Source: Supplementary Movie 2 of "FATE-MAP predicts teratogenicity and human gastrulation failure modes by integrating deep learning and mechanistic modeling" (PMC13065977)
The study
The authors grow human embryonic stem cells (H9) as disc-shaped colonies on 500 µm micropatterns and treat them with BMP4, which makes them differentiate into a 2D model of gastrulation. They combine drug screening, deep learning and mathematical models of the signals BMP, Wnt and Nodal to study how patterning varies and fails.

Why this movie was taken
To measure endogenous Wnt signalling in live colonies seeded at different densities. β-catenin is CRISPR-tagged with the red fluorescent protein tdmRuby2. The authors' image processing separates non-membrane β-catenin, their readout of active Wnt signalling, from the membrane-bound pool. The frames are false-coloured from dark blue to yellow; no colour key is given, but yellow is presumably higher signal. Three panels, one colony each, are labelled low (802 cells), medium (881) and high (923) density. Z-stacks were taken every 15 min; the printed clock runs from 0.00 to 47.75 h of the 48 h differentiation. The scale bar is unlabelled, probably 100 µm.

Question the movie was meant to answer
How does the β-catenin signal change over time and across the colony, and does this differ with cell density?

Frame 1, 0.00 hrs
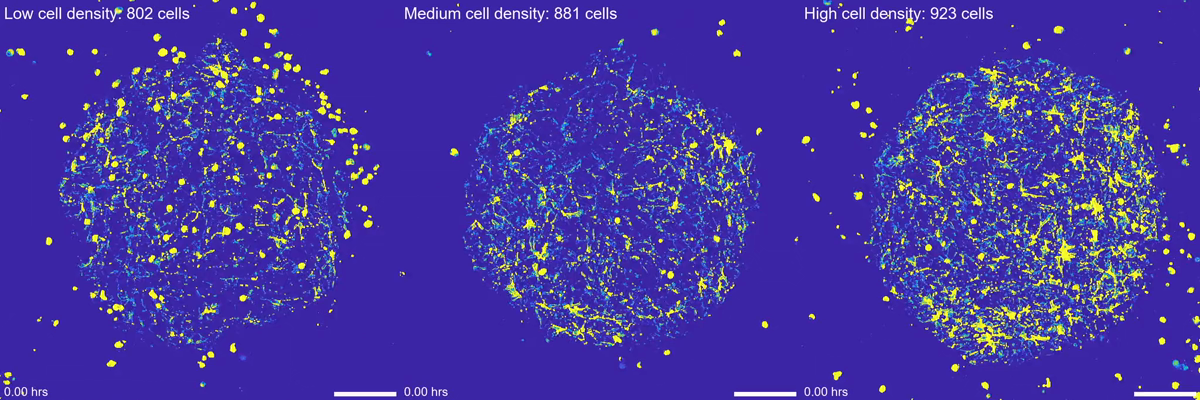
These colonies are discs of pluripotent human stem cells, an epithelium in which β-catenin does two jobs. At adherens junctions it links E-cadherin to the actin cytoskeleton. In the cytoplasm a destruction complex (Axin, APC, GSK3, CK1) keeps marking it for degradation, until Wnt blocks that complex and β-catenin accumulates, enters the nucleus and activates TCF targets such as Brachyury. From other gastruloid work, BMP4 acts most strongly at the colony edge and induces Wnt, which induces Nodal; together they pattern concentric fates, with extra-embryonic-like cells outside, primitive-streak-like cells further in and ectoderm-like cells at the centre. The movie tests whether cell number changes when and where the Wnt step occurs.

At the start, no colony shows a ring, and the low and medium colonies show no centre-to-edge gradient. Cell interiors are mostly dark, consistent with efficient β-catenin turnover. The remaining tdmRuby2 signal forms thin, broken segments resembling cell borders, so it is probably junctional β-catenin that the membrane separation left behind. The high-density colony has more of it, with a patchy excess toward part of its edge, which may reflect more crowded junctions rather than stronger Wnt signalling. Compact, saturated bodies on and outside the colonies, especially the low-density one, are probably rounded, dying or unattached cells, not Wnt responders.

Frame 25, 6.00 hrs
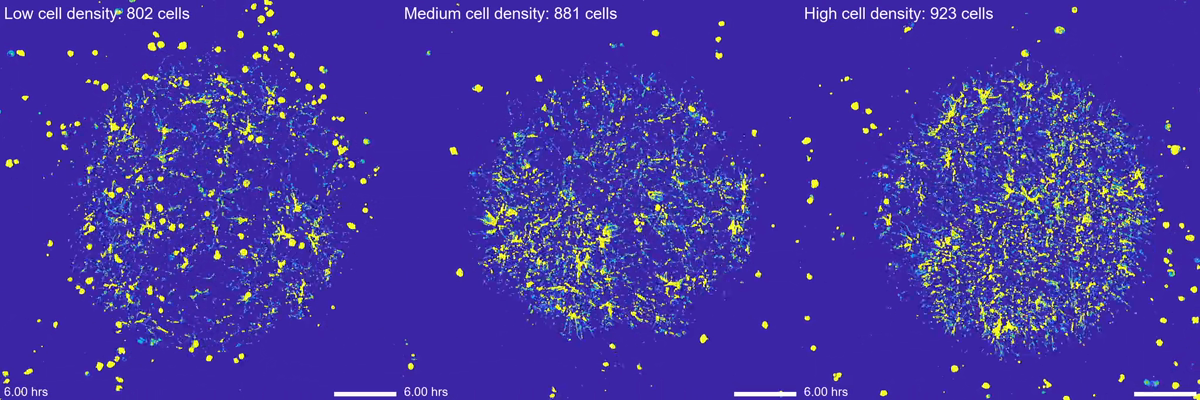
None of the colonies has yet mounted an organised Wnt response. After six hours the signal is still broken segments and specks around mostly dark interiors, with no ring or inward-moving front, so the destruction complex is probably still clearing β-catenin in most cells. A lag is expected: in other gastruloids BMP4 first activates signalling throughout the colony, which becomes restricted to the edge within 12 h (PMC6814242), and Wnt ligand must then be transcribed, secreted and accumulate.

The epithelium itself is being remodelled as its edge draws inward. The medium and high-density discs lose about 5% of their diameter, so the fine segments pointing outward at their margins are probably left by retracting edge cells. Published colonies also contract early, after ROCK inhibitor is withdrawn (PMC6814242). In the high-density colony, coarse star-like clusters, where several borders probably converge, disperse or shift within hours, and by 6 h a finer, denser speckle fills much of the interior, as tighter packing or junction turnover would produce. The medium colony gains an off-centre patch over the last hour or two, too recent to call signalling. The low-density colony remains sparse, and the rounded bodies around it hide any contraction.

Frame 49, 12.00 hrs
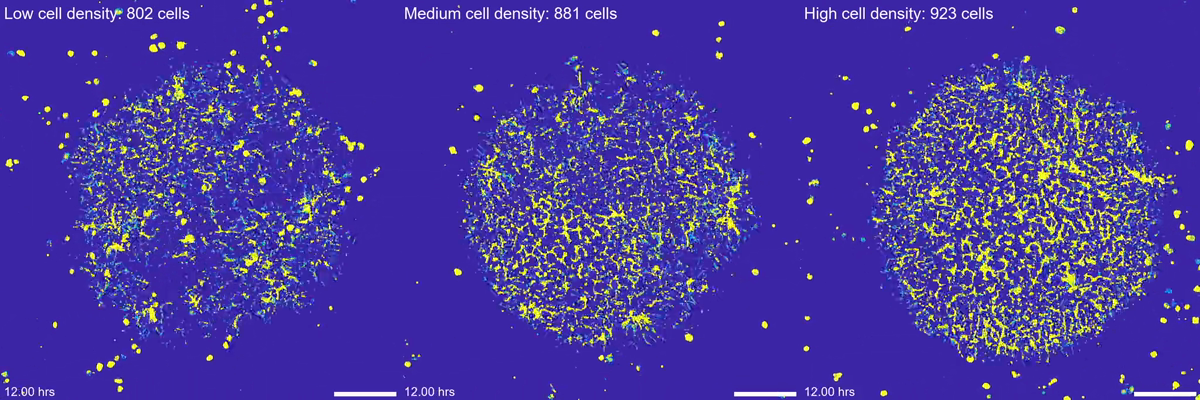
The epithelium is knitting into a more continuous sheet, and the discs stop contracting and re-expand. The high-density disc, narrowest at about 6 h, and the medium one, narrowest at about 8 h, both regain their starting width by 12 h. In the high-density colony, the speckle joins from about 9 to 10 h into thicker, branching segments, and by 12 h these form a partial mesh around dark, roughly cell-sized spaces over about two-thirds of the disc. The medium colony's off-centre patch persists and forms a similar mesh almost as early, but the rest of that colony lags. The low-density colony gains only scattered patches between gaps.

Because the mesh outlines cells, β-catenin is probably building up at or just beneath maturing adherens junctions, with some escaping the membrane separation. Rising cytoplasmic β-catenin squeezed around nuclei could look similar: in published colonies non-membrane β-catenin rises throughout the disc over the first 20 h, only slightly more at the edge (PMC6814242). The rim here stays finer and fainter than the interior, so this is not yet a ring-shaped Wnt wave.

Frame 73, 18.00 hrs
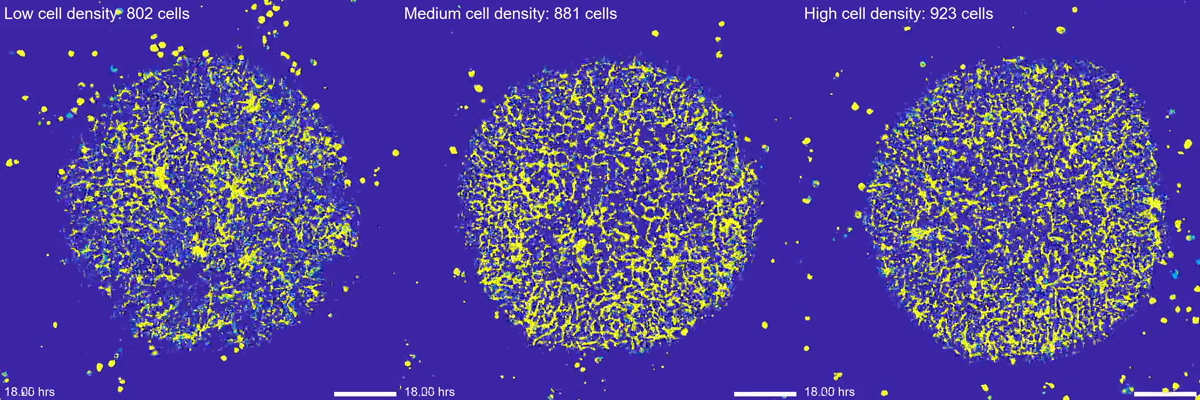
The sheets are closing in order of cell density while the discs spread by about 4 to 8% in diameter. In the medium colony, the mesh spreads from its off-centre patch into the sparse areas and covers about two-thirds of the disc by 15 h, some 3 h behind the high-density colony, and nearly all of it by 17 h. The low-density colony fills its gaps mainly from about 16 h and still has coarse clusters and a weaker sector. Because the discs widen as the mesh becomes denser, proliferation and junction maturation are more likely causes than lateral crowding alone. The high-density mesh becomes finer from about 15 h, with smaller dark spaces, as expected if cells divide and narrow.

The rim is no longer consistently weaker. In the medium colony, segments are now thicker and closer together along much of the margin than in the more open centre. This could be the first edge-biased Wnt response, but the band is incomplete and cell interiors stay mostly dark, so crowding at the edge explains it equally well. The high-density colony shows no clear ring.

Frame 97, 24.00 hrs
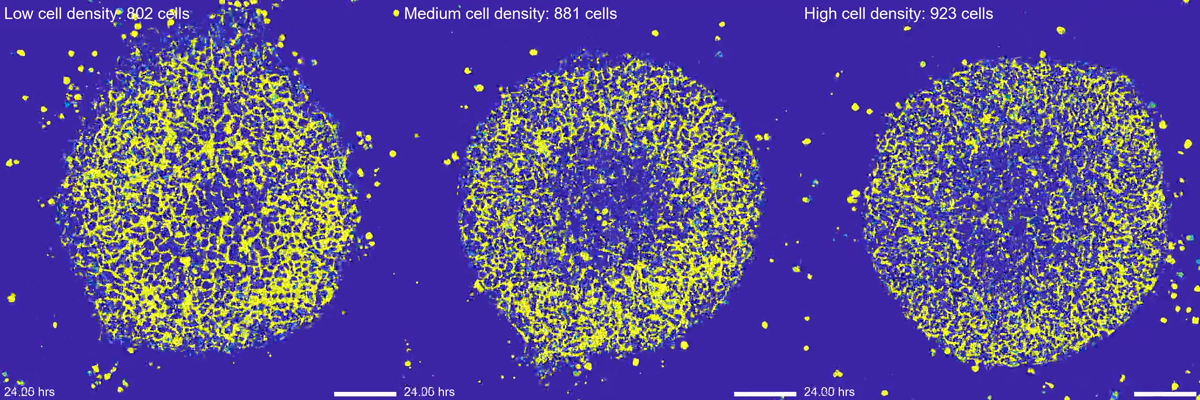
The medium and high-density colonies now lose their uniformity and gain a roughly radial pattern, because central cells lose β-catenin signal while outer cells gain it. In the medium colony the centre thins from about 19 to 20 h and is a dark core by 22 to 24 h, inside a broad annulus that brightens over the same hours and is strongest along one side. The high-density centre fades more gradually, with a softer boundary and a smaller outer gain. This favours the edge bias noted at 18 h being an early Wnt pattern: outer cells probably stabilise β-catenin in response to BMP-induced Wnt while central cells keep degrading it, perhaps helped by secreted inhibitors such as DKK1. Because the remaining signal still outlines cells, junction remodelling or a change in cell height at the centre could contribute.

The low-density colony lags, completing a continuous, coarser mesh by about 21 to 22 h. Only by 24 h does its centre look more open than its densest flank. From about 20 to 21 h, cells also extend beyond one margin in both the low and medium colonies, possibly by spreading off the pattern.

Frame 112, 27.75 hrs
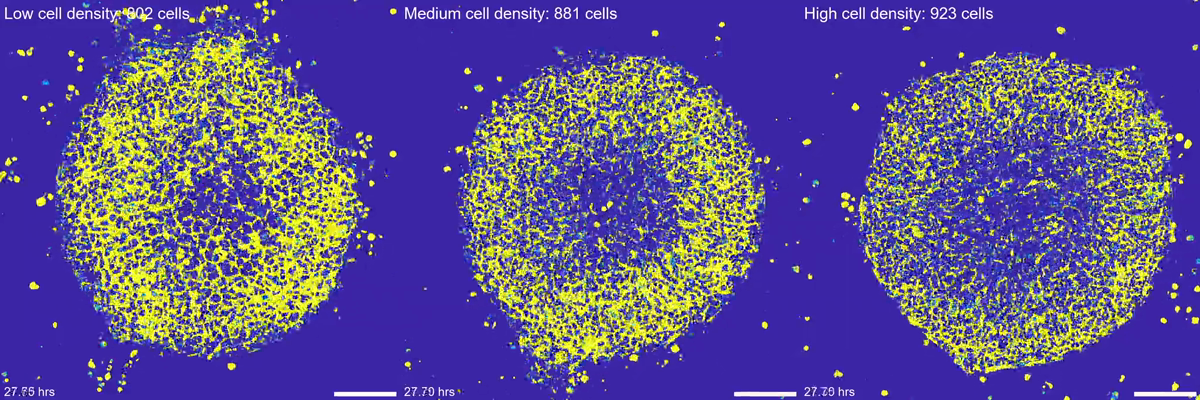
The low-density colony now sets up the same inside-outside pattern, and its filled zone advances toward the centre. β-catenin outlines around its outer cells thicken and encroach on the dark interiors, while the central mesh breaks up from about 26 h into a small, dim core. The inner border of the filled zone moves from about 165 to 115 µm from the centre, some 13 µm per hour. Published colonies show a Wnt front moving inward at about 6 µm per hour from 24 to 27 h (PMC6814242), so this is probably the Wnt wave. Part of the advance comes from the centre fading, and crowding or cell-height changes could still contribute.

The medium colony's annulus gains signal without moving much, and stays strongest along one side. The high-density centre dims over a wider area, and its outer signal stays finer. Dim cores thus widen with density. In other work, a dense epithelium limits BMP signalling to the edge because receptors are inaccessible at the centre and Noggin is induced (PMC6814242), so sparser cells may respond to BMP, and hence Wnt, further inward.

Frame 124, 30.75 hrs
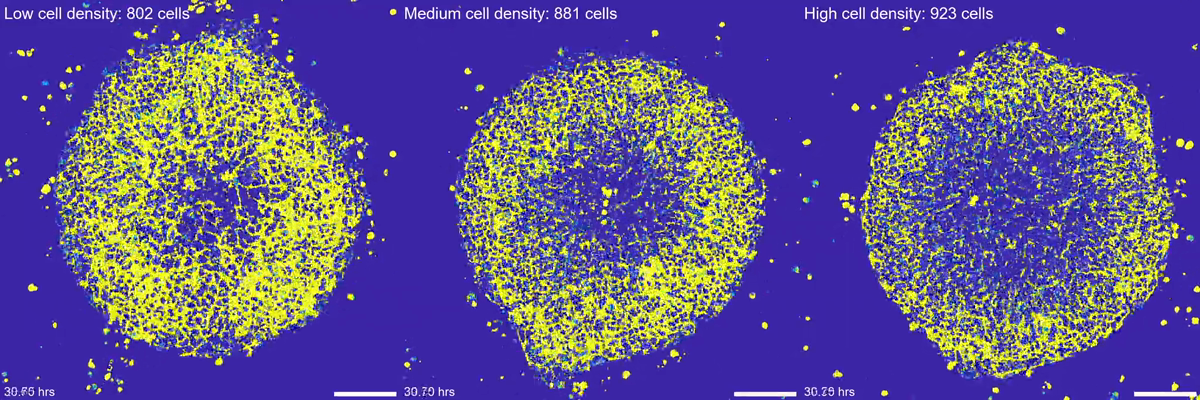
The inside-outside pattern is sharpening in all three colonies, and in the low-density colony the filled zone still moves inward. Its outer cells keep gaining β-catenin: outlines merge into nearly solid patches, especially on the flank opposite the outgrowth, leaving only small dark interiors, and the inner border advances another 20 µm or so, to about 92 µm from the centre. Such filling fits cytoplasmic build-up better than thicker junctions, though crowded or overlapping cells could look similar. The advance ends close to the dim core, which shrinks little and is crossed by a few thin borders that rearrange from hour to hour, so these cells probably keep junctions while degrading free β-catenin.

The medium colony's annulus brightens in place, and its marginal outgrowth fills with mesh as cells there probably join the sheet. In the high-density colony the interior dims to fine specks over a slightly wider area, making the outer band clearer but still thinner than in the others. The core thus remains widest at high density, consistent with dense cells restricting BMP-induced Wnt to the edge, although one colony per density cannot establish this.

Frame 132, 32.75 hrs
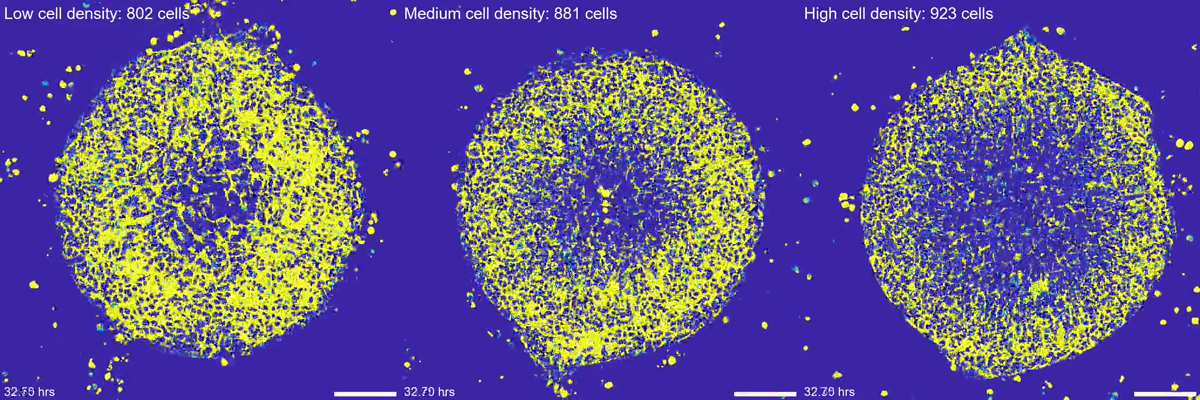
The three colonies are mostly holding the β-catenin pattern they have already set up: outer cells keep their signal, central cells stay low, and no front moves inward. In the low-density colony, the long, thin borders crossing the core break into shorter pieces that keep shifting, and the surrounding mesh loosens slightly. These cells are probably rearranging junctions without gaining free β-catenin. Its outer cells remain heavily filled, most solidly on one flank, but patch thickness varies between time points, so I would not claim a further Wnt rise.

In the medium colony, the annulus becomes more even around the disc, and signal concentrates along the margin beside the outgrowth, whose tip thins and fragments. Cells there may be compacting back into the sheet, so crowding could explain the gain as well as Wnt.

The high-density colony keeps its wide, dim interior. One compact interior cluster is too recent to interpret.

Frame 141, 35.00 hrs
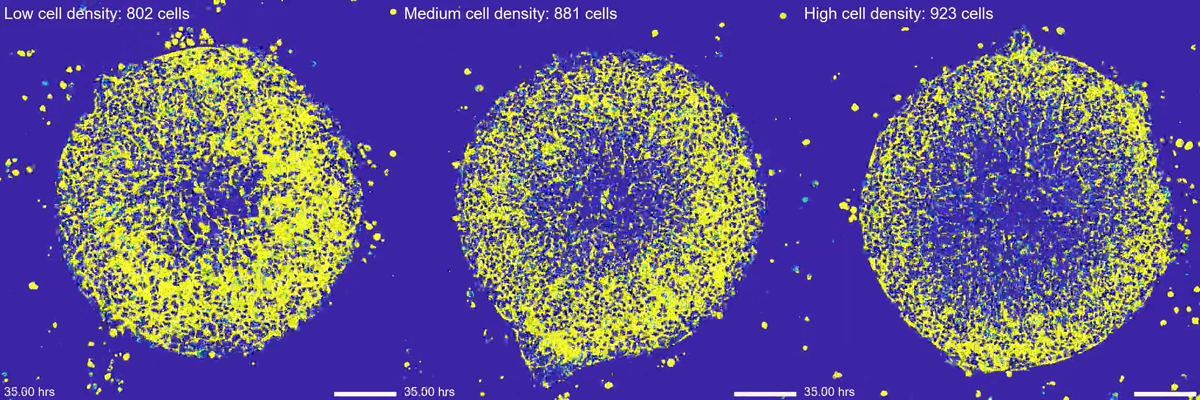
The colonies keep their inside-outside β-catenin pattern, and the high-density outer band starts to thicken inward. Its outer cells gain signal, and the border of the most strongly filled zone moves about 15 µm toward the centre; the medium border edges inward by about 5 µm, and the low-density one hardly moves. This may be a delayed Wnt advance at high density. The low-density colony becomes more lopsided: cells on its solid flank stay filled right up to a sharp core boundary, while those on the opposite side form a finer mesh that grades gently into the core. Wnt-stabilised β-catenin may therefore differ between flanks as well as with radius, though uneven packing or sheet thickness could do the same.

The low- and high-density margins tighten. The low-density outgrowth flattens into a smooth arc by about 34 h, with rounded bodies left outside, and a thin continuous line traces parts of the high-density edge. Edge cells are probably retracting under actomyosin tension.

In the medium colony, mesh reappears in the outgrowth while the dense signal at its base persists, so crowding there has lasted some hours. The high-density interior cluster vanished almost at once, so it was not a lasting Wnt focus.

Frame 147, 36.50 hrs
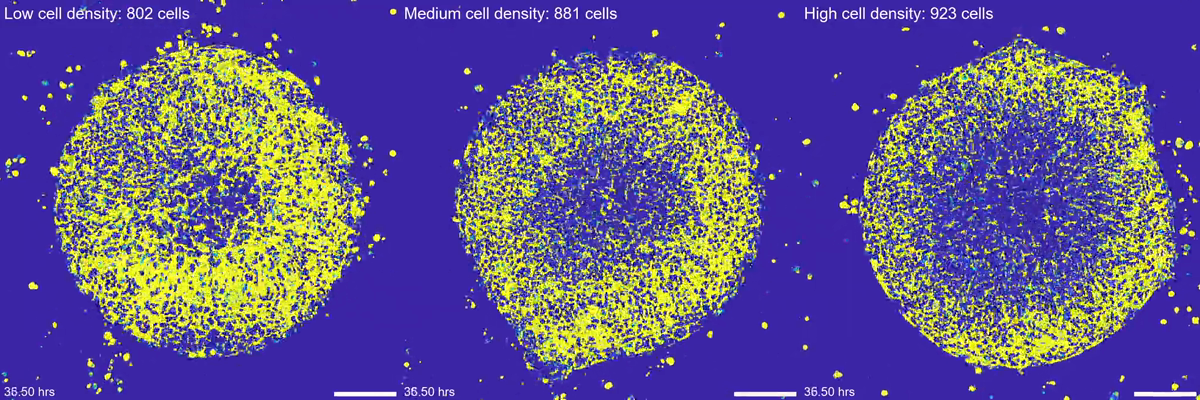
The high-density colony's outer band keeps widening inward while the other colonies largely hold their β-catenin pattern. Over 1.5 h its inner border moves another 6 to 9 µm toward the wide, still dim core, and its outer cells fill further, which fits a slow, late spread of Wnt-stabilised β-catenin.

In the low-density colony, the lopsidedness noted at 35 h softens slightly. Small dark interiors reappear among cells of the solid flank, while cells across the core form a somewhat fuller mesh. The core stays next to the solid flank with its sharp boundary, so the asymmetry remains. Core borders keep breaking and reconnecting between time points, which fits junction turnover without lasting accumulation of free β-catenin.

In the medium colony, the outgrowth shortens while the dense signal at its base dips briefly and returns, supporting lasting crowding as cells are pulled inward. A compact cluster in the opposite part of the annulus is too recent to interpret.

In the high-density colony, the marginal tuft is drawn into a smoother peak, probably by edge tension. Despite the wider band, its core is still the largest, so density still tracks core width.

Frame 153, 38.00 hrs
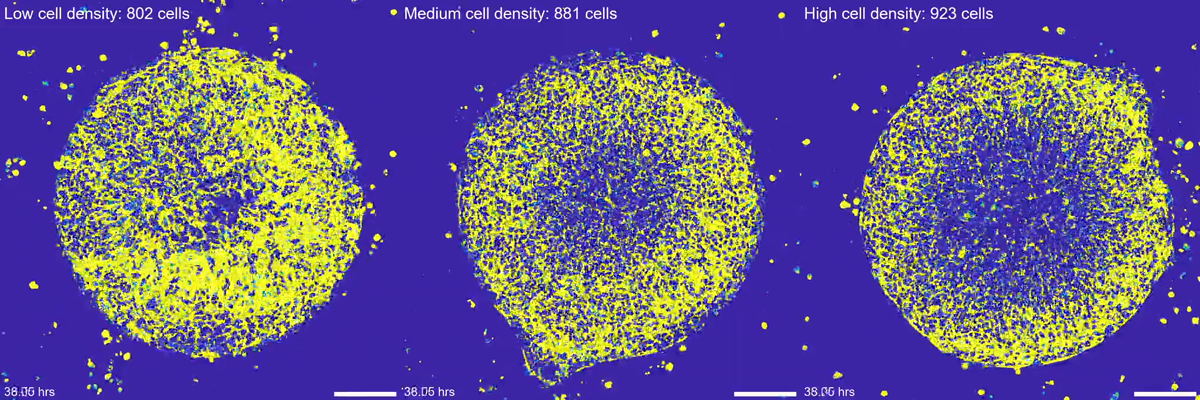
The dim core of the low-density colony is closing, while the colonies otherwise keep their inside-outside β-catenin pattern. From 36.5 to 38 h, mesh from the finer flank fills in around the darkest part of the core, which shrinks to a small area beside the solid flank; that flank again ends sharply, so the softening noted at 36.5 h was probably fluctuation. Cells may be rebuilding junctions there, or Wnt-stabilised β-catenin may be spreading inward. On part of the solid flank, the most heavily filled cells lie inside a finer-meshed margin. That would fit a primitive-streak-like Wnt zone inside an extra-embryonic-like rim, although cell packing or sheet thickness could produce it too.

In the medium colony, the dense signal at the outgrowth's base, present for about six hours, begins to loosen, and the outgrowth narrows to a thinly outlined flap, as if crowding there is easing. The compact cluster disperses almost at once, so it was not a lasting Wnt focus.

In the high-density colony, the marginal peak flattens by about 37 h while a neighbouring stretch of edge bulges beside a notch, probably reflecting uneven edge tension or adhesion. Its outer band creeps inward by a few micrometres, and its wide core stays dim.

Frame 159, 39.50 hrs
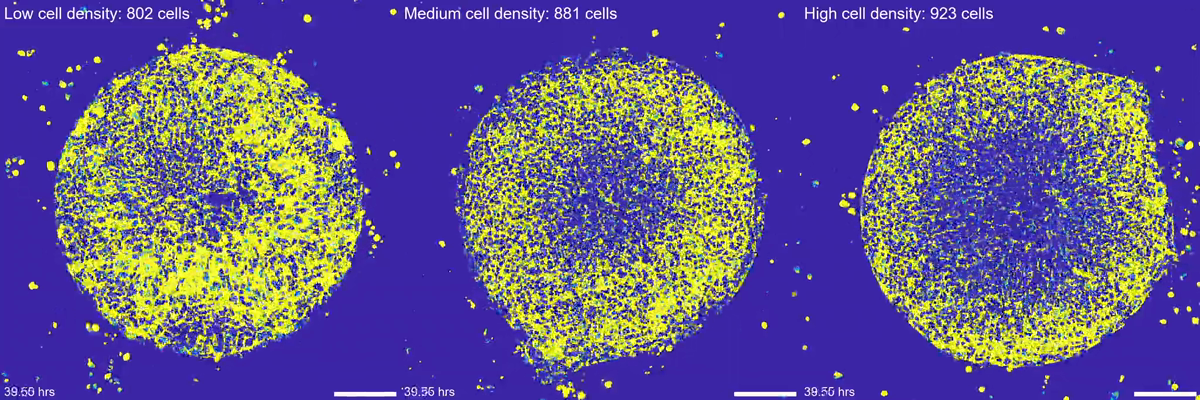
The colonies keep their inside-outside β-catenin pattern, but in the low-density colony the border between filled flank and dim core is becoming less sharp. Fine mesh continues to close around the darkest part of the core, reducing it to a narrow slit by 39.5 h, while the filled cells beside it separate into streaks and small patches. The core has now been closing for about three hours, so some inward spread of Wnt-stabilised β-catenin is possible. However, the flank loses solidity as the core fills, and the core gains outlines rather than filled cells, so cells rearranging junctions or shifting across the border explain it as well as a front does.

In the medium colony, the thin flap at the outgrowth collapses over about an hour into a short, dense knot at the margin. This again fits retraction and crowding better than local Wnt activation.

The high-density colony's core remains widest and dimmest, with fewer isolated bright clusters, while its bulge and notch change little.

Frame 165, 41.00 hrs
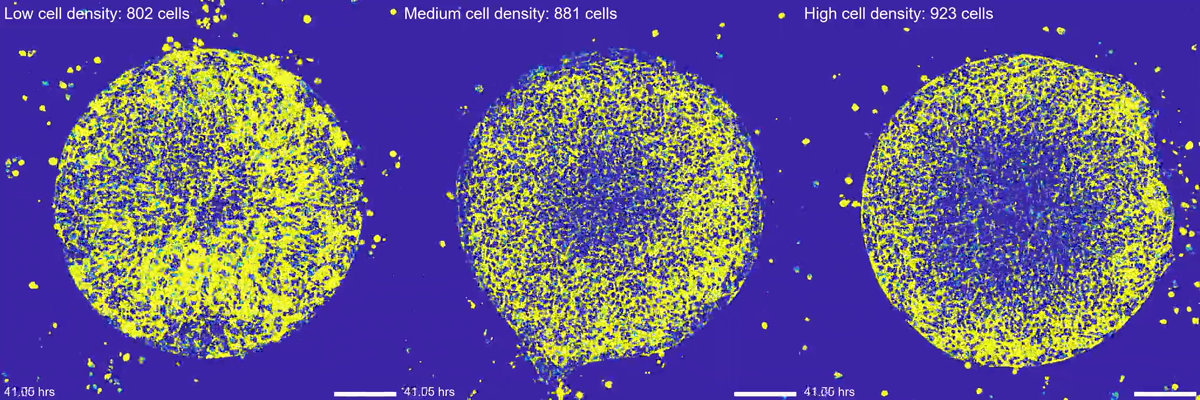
The low-density colony is losing its distinct dim core, while the other two largely keep their inside-outside β-catenin pattern. The core slit breaks into small gaps that shift between time points, and by 41 h fine mesh crosses most of it. The adjoining filled flank keeps separating into streaks, many pointing toward the core. The softening noted at 39.5 h has therefore lasted, unlike the one at 36.5 h. Cells are probably shifting or stretching across the border and rebuilding junctions. Because the core gains outlines rather than filled interiors, this remains weak evidence for Wnt spreading inward. Near one margin, a finer, dimmer pocket still lies outside the filled cells, so the possible outer rim noted at 38 h persists locally.

In the medium colony, the marginal knot loosens into a narrow peak with fragments outside, again fitting transient crowding. The high-density colony's wide core stays dim while its bulge rounds slightly, so tissue shape changes without resetting the pattern.

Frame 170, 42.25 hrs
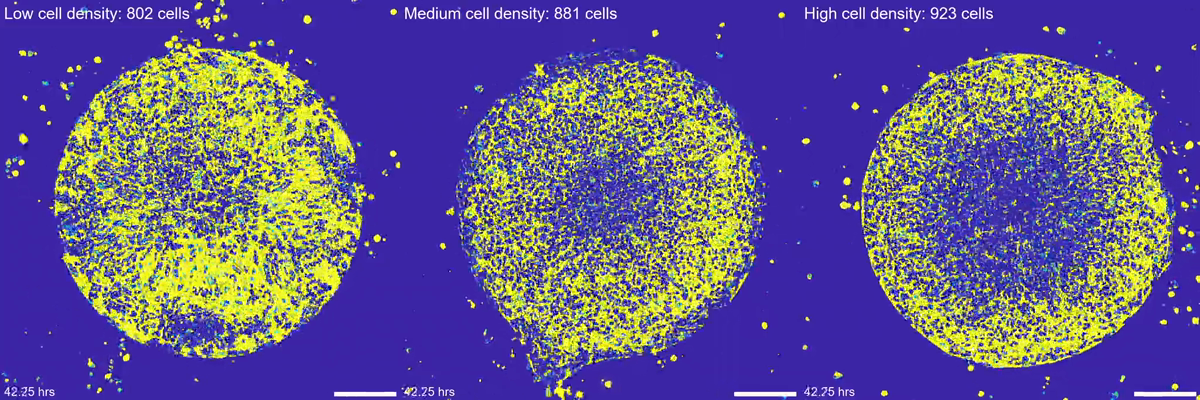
The low-density colony shows no inward spread of filled cells, while the medium colony's outermost cells begin to fade. In the low-density colony, the former core is still crossed by fine mesh around one or two small gaps that open, close and shift within 15 to 30 min, which suits junction turnover better than stable accumulation of free β-catenin. On the flank beside it, many streaks still point toward these gaps, so cells there are probably stretched or aligned radially, perhaps by tension or inward crowding. Part of this flank looks more solid again at the end, too recently to call a Wnt rise.

Near one margin, the dim pocket outside the most filled cells persists and becomes better defined. This strengthens the case for a local outer rim with less β-catenin, though thin or loosely packed cells could look the same.

In the medium colony, cells re-form a thinly outlined flap beside the marginal peak, continuing its cycles of spreading and retraction. Along other stretches the margin is fainter than the annulus inside it, possibly as outer cells leave the Wnt-high state or thin, while the inner border edges about 5 µm inward. The high-density core stays widest and dimmest, although its outer band also gains a few micrometres.

